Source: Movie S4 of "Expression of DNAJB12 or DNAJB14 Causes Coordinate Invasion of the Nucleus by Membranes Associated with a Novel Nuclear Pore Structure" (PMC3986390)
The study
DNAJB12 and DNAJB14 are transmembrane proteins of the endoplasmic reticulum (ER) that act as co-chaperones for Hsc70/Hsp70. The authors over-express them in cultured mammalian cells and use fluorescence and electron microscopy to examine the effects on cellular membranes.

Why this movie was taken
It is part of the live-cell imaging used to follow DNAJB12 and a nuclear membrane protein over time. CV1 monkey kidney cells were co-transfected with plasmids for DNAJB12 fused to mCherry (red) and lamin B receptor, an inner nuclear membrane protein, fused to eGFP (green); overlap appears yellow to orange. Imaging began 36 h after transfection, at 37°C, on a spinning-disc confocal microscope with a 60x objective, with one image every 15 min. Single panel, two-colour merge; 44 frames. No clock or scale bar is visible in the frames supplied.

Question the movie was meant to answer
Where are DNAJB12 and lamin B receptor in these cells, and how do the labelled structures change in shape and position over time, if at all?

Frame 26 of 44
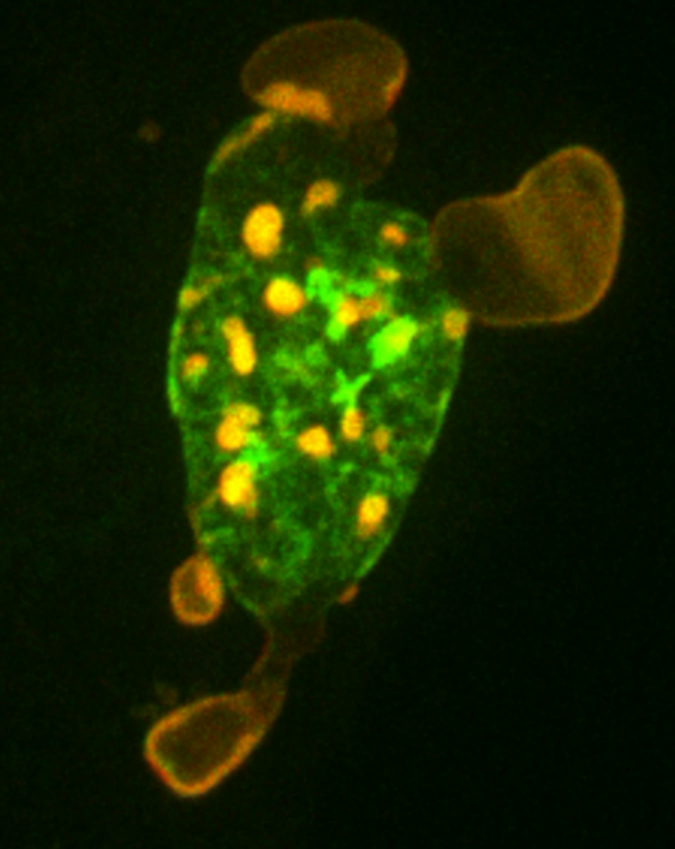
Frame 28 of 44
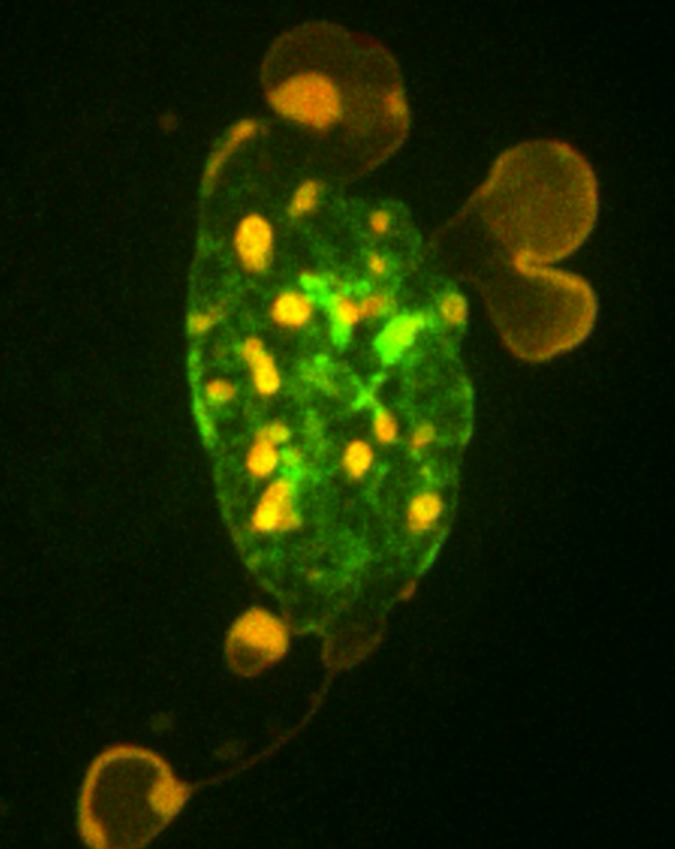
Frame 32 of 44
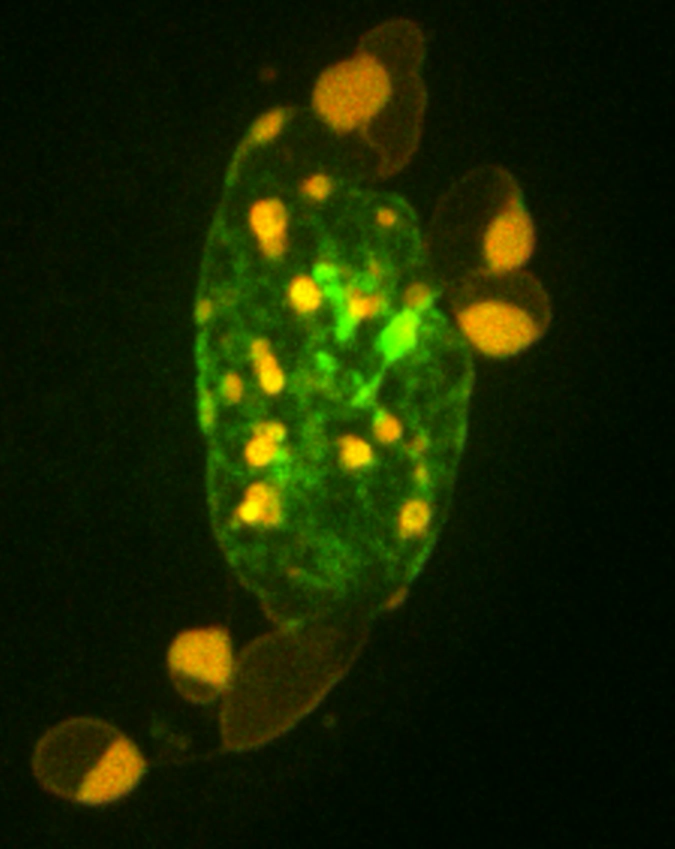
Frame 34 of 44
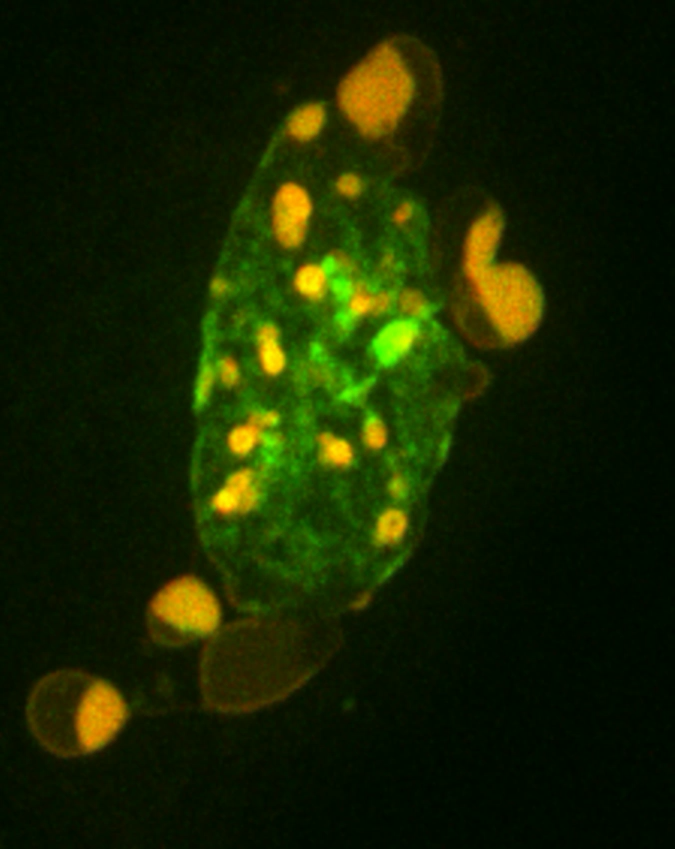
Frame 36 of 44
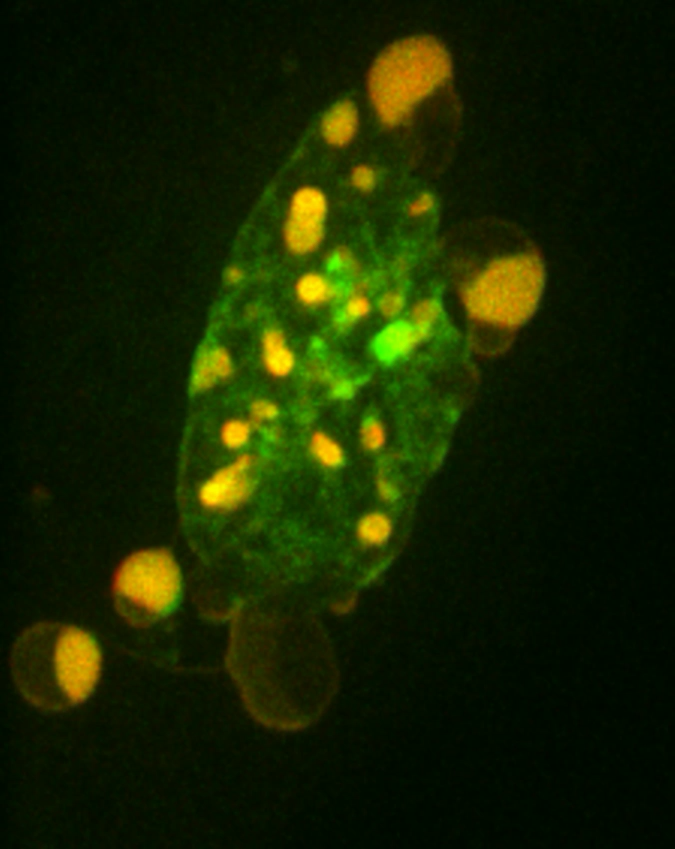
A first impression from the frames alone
Separate structures condense nearly in step, suggesting a shared trigger or threshold. Frames show: by frame 24 the lobe membranes are thin or evenly lined, apart from one dense side of the upper balloon. Between about frames 26 and 32, four spatially separate lobes each gather DNAJB12 and LBR into a sharply bounded dense domain. The long-lived band on the upper rim rounds into a compact body slightly later (frames 31-35). Established: these compartments are probably all continuous with the ER and nuclear envelope. Inference: independent mechanical collapse would not be expected to coincide. A shared concentration threshold, a chaperone or ATP change, a change in ER lumen or osmotic state, or a light-induced stress could trigger condensation everywhere at once.

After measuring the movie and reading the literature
Four of five nuclear blebs compact together
In one cell, four of five membrane balloons on the nucleus packed their wall material into dense lumps within about 45 minutes of each other, but the fifth, palest balloon never did, and why they coincided was not tested.

The proposed shared trigger cannot be tested here: it needs many cells, z-stacks and perturbations, and the paper offers one such cell. What can be checked is the timing.

Overexpressed DNAJB12, with lamin B receptor, balloons out of this CV1 nucleus as thin-walled lobes. Four of the five lobes present at frames 24-36 then gather their label into dense lumps nearly together. The width of dense material reaches half its rise at frames 27-28 (upper), 28 (tethered), 28-29 (small lower) and 30-31 (lateral), a spread of 30-45 minutes whichever of four thresholds is used. Clipping, scaling and bleaching do not explain it. By dense share of signal the tethered lobe leads at 24, and the upper and small lobes are already partly dense beforehand. The rim band rounds at 31-34 but was already bright.

The fifth lobe, at the base, was missed by the first reader. It is the palest, inflates while the others compact, and stays thin-walled to the end. Any trigger must therefore be selective. An earlier upper protrusion also compacted at frames 8-12: its area halved, its total signal barely changed, and the cap later re-spread. That episode is not clean evidence for independence, because the rim band and a side body brightened around the same time, while pale blebs again did not.

What is seen is redistribution: total signal in three of the four lobes varies only 4-6% while dense material grows, and both proteins concentrate equally. That membranes are stacking is inferred, helped by the whorls the authors saw by electron microscopy in intranuclear bodies. My preferred reading, about 55%, is local compaction in loaded lobes of similar age. Against it, deflation accompanies compaction in only two of four lobes, and independent lobe clocks reproduce such tight timing in only 2-8% of simulations. A trigger acting on loaded lobes remains possible, about 20%.

None of three other movies shows comparable billows compacting.

The nearest paper is the source itself. It describes billowing, partial retraction, and synchronous formation of intranuclear bodies; Figure 7B shows the dense domains without comment, and Figure S2 shows no billows. Reversible compaction of proliferated ER is known from OSER work. Left as new is a modest single-cell observation: four of five cytoplasmic billows compacting almost together, the palest one spared.

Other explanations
A. Cell-level trigger (chaperone/ATP, ER-lumen osmotic state, light): about 20%. For: spread 2-3 frames at all four thresholds; independent uniform timing gives 2 frames or less in 0.26% of simulations, chosen after seeing the data; the frames 8-14 changes may be a second grouped episode. Against: 1 of 5 lobes spared and inflating at the time; pale blebs spared at 8-14; intranuclear bodies dense from frame 1; no step in nuclear area or brightness. A trigger acting only on loaded lobes is not excluded.
B. DNAJB12 level rising past a common threshold: about 15%. For: pale lobe spared. Against: earlier cap re-dispersed; overlaps with the local-load reading.
C. Movement into focus or rotation of domains: about 8%. Against: constant integrated red, continuous wall-to-lump change. No z data; Methods do not say slice or projection. The lateral lobe loses signal after 31, possibly out of plane.
D. Scaling, clipping, bleaching: under 3%.
E. Tension-driven lipid domains: weak; in vesicles domains appear when swollen, opposite to the earlier protrusion and tethered lobe.

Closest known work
Nearest: PMC3986390 (source, opened): same cell; billowing, partial retraction, and synchrony of intranuclear bodies. Left as new: near-simultaneous compaction of 4 of 5 cytoplasmic billows, the spared pale one, and conserved total signal.
PMC8430881 (opened): HMG-CoA reductase OSER in plant cells; ER membranes added at the edge and compacted with reduced lumen; reversible, dynamic. Same kind of process; no inflated lobes or inter-body timing in passages read.
PMC3618057 (opened): YFP-Langerin stacked ER, static by FRAP; shows that tag self-association can drive stacking; no billows.
PMC4197780 (opened): osmotic swell-burst phase separation in lipid vesicles; asynchronous between vesicles, domains when swollen; opposite sign.
PMC2737311 (search listing only): calnexin-induced OSER.

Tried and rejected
My first statement that the frames 8-12 compaction happened by itself was too strong: a closer view shows the rim band and a side body changing at 10-14, so I withdrew it and moved the verdict from 'not supported' to 'cannot tell'. Threshold choice does not explain the coincidence. Clipping, scaling, bleaching, repeated frames and a nuclear-size step do not. Deflation as a full account fails in 2 of 4 lobes and on frame differences. The 98th-percentile/median contrast was noisy and not used. Dense-share onset is unusable for the small lobe. A planned measurement of the early side body was not completed; it is judged by eye. Simulations use eye-read birth frames and four lobes.

